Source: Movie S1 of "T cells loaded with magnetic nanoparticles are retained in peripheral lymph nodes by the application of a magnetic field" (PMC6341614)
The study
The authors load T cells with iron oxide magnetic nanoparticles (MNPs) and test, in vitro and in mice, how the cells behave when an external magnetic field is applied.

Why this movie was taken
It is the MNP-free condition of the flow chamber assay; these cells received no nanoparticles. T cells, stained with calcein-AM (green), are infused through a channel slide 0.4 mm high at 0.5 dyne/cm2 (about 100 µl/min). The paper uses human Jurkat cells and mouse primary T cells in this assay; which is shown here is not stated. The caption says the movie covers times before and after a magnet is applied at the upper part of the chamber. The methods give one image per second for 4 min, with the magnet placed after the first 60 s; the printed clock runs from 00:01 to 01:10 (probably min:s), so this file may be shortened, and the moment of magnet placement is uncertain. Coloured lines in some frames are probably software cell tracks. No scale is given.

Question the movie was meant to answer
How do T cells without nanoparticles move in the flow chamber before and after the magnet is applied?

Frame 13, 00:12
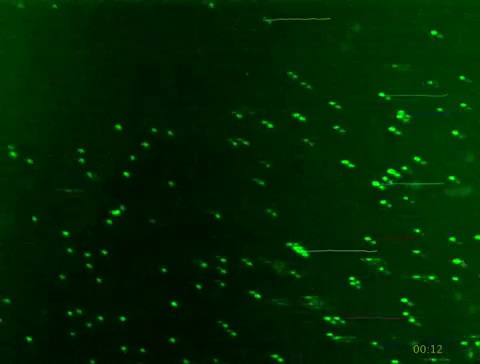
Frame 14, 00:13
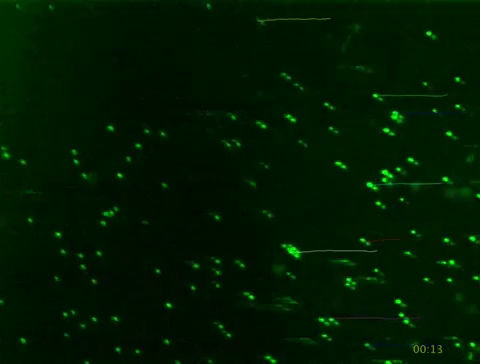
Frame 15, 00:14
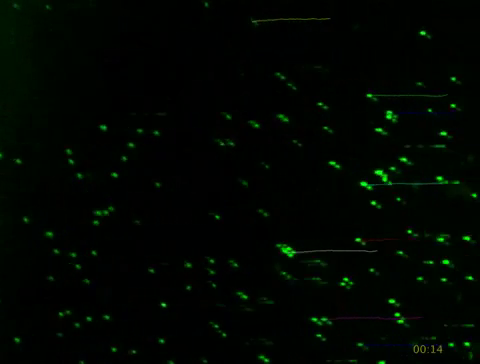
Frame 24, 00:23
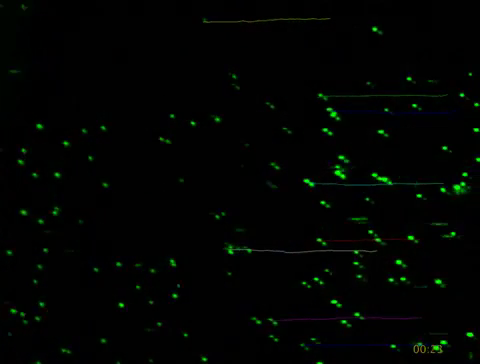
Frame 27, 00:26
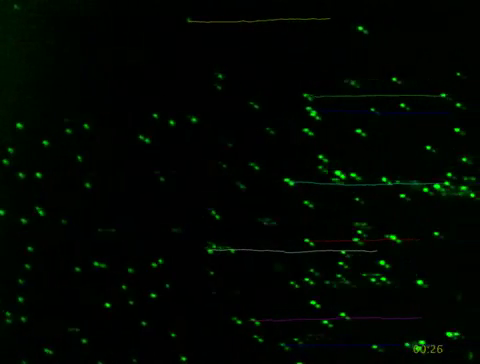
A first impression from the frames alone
A minority of particle-free T cells bend toward the upper part after the flash while neighbours stay straight. Before the flash, none of 96 measured paths leaned more than 1.5 degrees toward the upper part; afterwards about one in five did. At least three cells at well-separated positions along the channel (one mid-channel, two near the upper edge) seem to begin bending within roughly ten seconds of the flash. Similar timing at different positions favours an event in time over a fixed distortion of the streamlines. Adjacent straight paths argue against one common flow change. Unlabelled T cells should feel almost no magnetic pull, so stray particles or iron in some cells, a slide tilt acting on weakly coupled cells, or height-dependent secondary flow are open explanations.

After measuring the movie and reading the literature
Some "particle-free" control T cells drift magnet-ward
In the one control movie of T cells given no magnetic particles, 44 of 235 tracked cells drifted toward the magnet side after a flash that probably marks magnet placement, against 0 of 82 before it; stray magnetic material on some cells is the likeliest but untested cause.

No test in this movie can show the cause: there is no dummy magnet, reversed magnet, iron assay or cell height. One test I could run, matching neighbours, came out partly against my preferred reading. What follows separates what is seen from what is inferred, and covers one movie only.

Seen. This is the negative control of a magnetic retention assay. Before the bright flash at frames 13-14, 0 of 82 cells leaned more than 1.5 degrees toward the upper edge. Afterwards 44 of 235 did, and 2 of 235 leaned as far down. Among cells followed across the flash it was 0 of 35, then 9 of 35. The lean persists within a cell (r = 0.82). The seven largest bends start at frames 14-21 at widely spread positions, and later pseudo-flash times give few. The only whole-field jump is downward without rotation, so it cannot mimic the lean. The other cells are not perfectly straight: they turned by about half a degree.

The loaded-cell movie has a similar flash, straight paths before it and a median lean of 6-10 degrees toward the same edge after it. The flash is therefore probably magnet placement. Control leaners drift sideways about a third as fast.

Inferred. Stray magnetic material on some control cells is the best explanation, about 0.65. Carry-over in shared tubing or, for mouse cells, residue from the isolation kit are possible sources. Of 35 leaning windows with a neighbour matched for place, time and speed, 26 had a non-leaning one.

Against it, leaners cluster (30% of matched neighbours lean, against 16% around non-leaners). Turning correlates with speed before the flash (rho 0.42, n = 35), and leaners sped up, while loaded cells were slower after the flash. These fit a height-dependent flow change when the magnet is clamped on, which I keep at about 0.25. Intrinsic magnetism is unlikely from force estimates, and untreated cells given alone did not gather at a magnet in mice (Fig 7f).

The paper says MNP-free cells in this movie "only moved in the flow direction" and plots a compact cloud near zero. It discusses particle transfer only for mixed injections. The nearest opened paper, PMC8394404, warns of spill from positively coated particles but shows no control paths in what I read. What is new is small: one published control is not entirely indifferent to magnet placement. Loaded cells respond far more, so the paper's main result stands.

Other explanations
1. Height-dependent secondary flow or channel deformation when the magnet is clamped on: about 0.25 (raised). For: a knock at frame 14; even non-leaners turn by 0.5 deg; lean correlates with speed (rho 0.23-0.45 by track length) and change with speed BEFORE the flash (rho 0.42, p = 0.01, n = 35; 0.47, p = 0.01, n = 29; not significant at n = 21 and 13); local clustering 30% v 16%; lean rare in slowest windows (2/68). Against: pre-flash speed does not clearly separate leaners from others (5.59 v 5.28, p = 0.23); 26/35 matched leaning windows have a non-leaning neighbour; no decay to the end. Cell height was not measured, so this stays open.
2. Native cell magnetism or a biological field response: about 0.04. Estimated native force 0.001-0.04 pN v 0.06-0.09 pN bulk drag under assumed gradient and scale. Fig 7f shows untreated mouse T cells given alone do not accumulate at a magnet in vivo. Iron-rich splenic macrophages exist (PMC4531335) but about 19% is too many.
3. Slide tilt (gravity): about 0.03. Should move all similar cells; not excluded by magnitude alone.
4. Registration or tracking artefact: <0.02; jump is downward, 0/82 before with the same tracker.
5. Fixed streamline distortion: <0.02; 0/82 before, bends at x = 80-428, none comparable later.

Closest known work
Nearest: PMC8394404 (opened), SPION-loaded T cells under flow with unloaded controls; warns that APS-type positive coatings may detach and spill, finds no spill for citrate particles. Same concern and coating class; no control-cell trajectories in the passages read.
PMC6341614 (source, opened): same movie, states the opposite for the control; invokes MNP transfer only in mixtures in vivo.
PMC4531335 (opened): unlabelled splenic red pulp macrophages are superparamagnetic and contaminate isolates. Same kind of result, different cell, no flow paths.
PMC5537260 (opened): sorting of intrinsically magnetic cells; warns of contamination with superparamagnetic material.
PMC11857336 (search abstract only): drift used to read single-cell iron in red cells.
Left as new: only that 44/235 cells of this one published control lean magnet-ward after the flash.

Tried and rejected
- First tracking run used a wrong starting speed and was redone.
- Fixed-cell registration failed; common-mode displacement of all cells used instead.
- S2 pre-flash cells were missed at first; several starting speeds tried, small overlapping samples.
- Brightness does not separate leaners (rho -0.01).
- Excluding gravity by magnitude was inconclusive.
- Joining fragments did not change the result (19% before and after joining).
- The matched-neighbour test did not come out cleanly for iron: it showed local clustering.
- A further literature search found nothing relevant.

